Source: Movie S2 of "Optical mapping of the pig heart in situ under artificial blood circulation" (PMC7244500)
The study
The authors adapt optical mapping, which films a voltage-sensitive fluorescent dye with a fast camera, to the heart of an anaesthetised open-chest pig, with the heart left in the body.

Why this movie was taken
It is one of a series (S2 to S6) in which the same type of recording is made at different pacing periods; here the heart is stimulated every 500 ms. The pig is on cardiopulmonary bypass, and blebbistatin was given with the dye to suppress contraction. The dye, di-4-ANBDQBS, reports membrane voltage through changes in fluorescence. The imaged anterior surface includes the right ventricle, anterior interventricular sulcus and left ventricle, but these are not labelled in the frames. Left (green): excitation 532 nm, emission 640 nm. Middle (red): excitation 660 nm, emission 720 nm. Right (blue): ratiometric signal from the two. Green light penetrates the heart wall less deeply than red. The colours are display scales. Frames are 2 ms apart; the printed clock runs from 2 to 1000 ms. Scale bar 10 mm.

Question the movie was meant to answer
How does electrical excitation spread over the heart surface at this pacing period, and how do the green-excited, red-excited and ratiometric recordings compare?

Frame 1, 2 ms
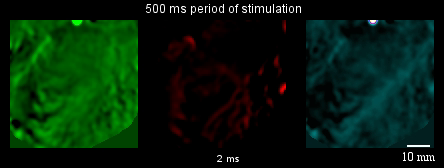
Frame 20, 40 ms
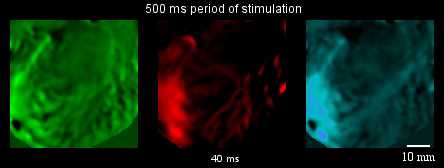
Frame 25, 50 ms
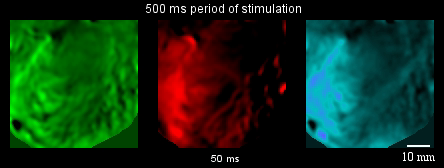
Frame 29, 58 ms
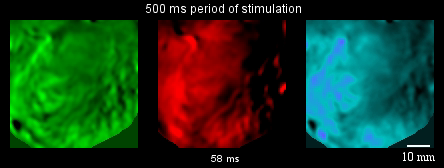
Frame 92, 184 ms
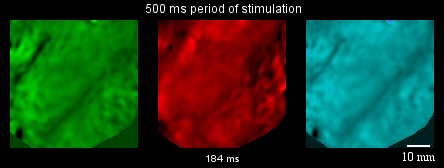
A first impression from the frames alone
The superficial 532 nm upstroke leads the deeper-weighted 660 nm upstroke, which sits badly with a wave rising from depth. The notes explain the fast spread across the upper centre by a front arriving obliquely from deeper muscle. They also measure half-rise at 532 nm about 1-2 ms before 660 nm, with a slower 660 nm upstroke. Deeper-sampling light should lead, or at least not lag, if depolarization rises toward the epicardium. The lag could mean activation runs inward from the surface over much of the field, that the lead changes sign between regions, or that the wider 660 nm volume simply blurs the rise. A regional lead map could reveal transmural wave direction in situ without inserting electrodes. Separate camera timing or normalisation could mimic a uniform lead.

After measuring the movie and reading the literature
Green-before-red lead does not repeat across movies
In this pig-heart movie the green-excited signal rises about 1.5 ms before the red-excited one, but only 1 of 5 movies of the series shows such a lead, and the two colours were probably recorded separately and lined up afterwards, so the lead cannot tell whether the electrical wave travels inward or outward through the heart wall.

Three tests that the claim needs could not be run: raw-channel synchrony, simultaneous two-colour recording, and a depth measurement.

When the heart surface depolarises, green light should report mostly the outermost muscle and red light a thicker layer. The first reader saw green rise 1-2 ms before red and argued that this conflicts with a wave climbing from depth.

In Movie S2 the number is right. Over about 13,400 pixels the red half-rise trails green by 1.5-1.65 ms, the map repeats between two beats (r = 0.93), and red rises more slowly, 9.2 against 7.8 ms. The emphasis is wrong: the lead is about 2 ms on the pacing side but only 0-0.6 ms in the upper centre, where 31% of pixels reverse.

The lead does not repeat. Its median is positive in 1 of 5 movies (S2), near zero in S4 and S5, and negative in S3 (-2.8 ms) and S6 (-1.1 ms, poorly gated). S2 and S3 activation maps look alike by eye, yet their lags differ by over 4 ms. The Methods describe one camera behind a motorised filter wheel, with green 'recorded additionally'. In S2 the last 30 red frames copy frames 221-250 while green does not repeat; this copying was found in 1 of 4 movies tested. I infer separate recordings aligned afterwards. The stimulus pulse seen in green is not visible in red, though clipping or the filter could hide it.

The slower median red upstroke is seen in 5 of 5 movies, in 74-82% of pixels. It is the authors' own result (their Fig. S4 could not be displayed), and rabbit work with the same dye relates upstroke length to depth weighting and lateral scatter. I did not test the cause.

What survives is relative. With medians removed, green is earlier on the pacing side than in the upper centre by 1.5-2.8 ms in S2-S4, whose maps correlate at 0.62-0.70. A panel shift does not explain it (R2 = 0.008). Simulated blur gives at most 0.4 ms of it, although it correlates with the map at up to 0.50. Surface-first spread near an epicardial pacing site (compare Fig. 3d) is one possibility. Evidence against: the distant right/LV region is also relatively green-early in S2-S4, S5 reverses, S2 correlates with S5 and S6 at only 0.32-0.33, and lag also tracks signal amplitude (r = 0.31). Depth was never measured, and the movies may be from one heart.

So the headline lead is most likely an alignment artefact, the shape difference is in the paper, and the regional remainder is unexplained.

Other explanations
1. Inward activation over most of the field. For: 82% of S2 pixels have positive lag. Against: 0 of 4 other movies have a positive median lag. About 4%.
2. Lateral blur at 660 nm. For: blurring green alone reproduces part of the map (r = 0.33, 0.45, 0.50 at 4, 7, 10 px), at 7 px gives the 9.2 ms rise, and lag correlates with the Laplacian of activation time (r = 0.48). Against: its mean predicted lag is -0.1 to -0.4 ms, wrong in sign for the lead, and it gives at most about 0.4 ms of the 1.6 ms pacing-side to upper-centre difference. A real contributor; about 30% as the main cause of the regional pattern with depth averaging not separated.
3. Shift between panels. Best shift 0,0 px; gradient fit R2 = 0.008. About 3%.
4. Display clipping, amplitude and normalisation. Up to about 0.8 ms on half-rise; lag also correlates with green amplitude (r = 0.31) and with rise difference (r = -0.36). Could contribute regionally; about 20%.
5. Different beats in the two recordings. Plausible at fast pacing (S5, large lags beside a steep front); S2-S4 maps correlate at 0.62-0.70 but with S5 and S6 only at 0.27-0.46. About 15% for S2-S4.

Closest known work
PMC7244500 (source, opened): same slower upstroke under 660 nm, same hearts; no delay map found. PMC4400155 (nearest other paper, opened at passages): same dye, rabbit, with transmural microelectrodes; divides the upstroke into depth-weighted and lateral-scatter parts that change with pacing site, 90% of signal from within 4.8 mm. Differs: rabbit, isolated, 660 nm with no two-colour lag map in the passages read. PMC6798176 (opened at passages): upstroke shape reflects sub-surface wave orientation, mouse, single wavelength. PMC2895625 and PMC3250680 (wavefront orientation at depth; surface activation time) are cited by PMC4400155 but could not be opened. Dual-excitation transmural imaging by Walton and colleagues is recalled from memory only; a search did not return it. Left as new: only the relative two-colour regional map in pig in situ, unexplained and not validated.

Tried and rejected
Inward activation across the field (sign not kept); panel shift; lateral blur as cause of the lead; bottom clipping as whole cause; border pulse as synchrony check (not visible in red); upstroke-shape index as direction test (regional medians 0.50-0.55 in both colours, too little contrast). The first analysis run failed on a sub-frame extrapolation and was fixed.

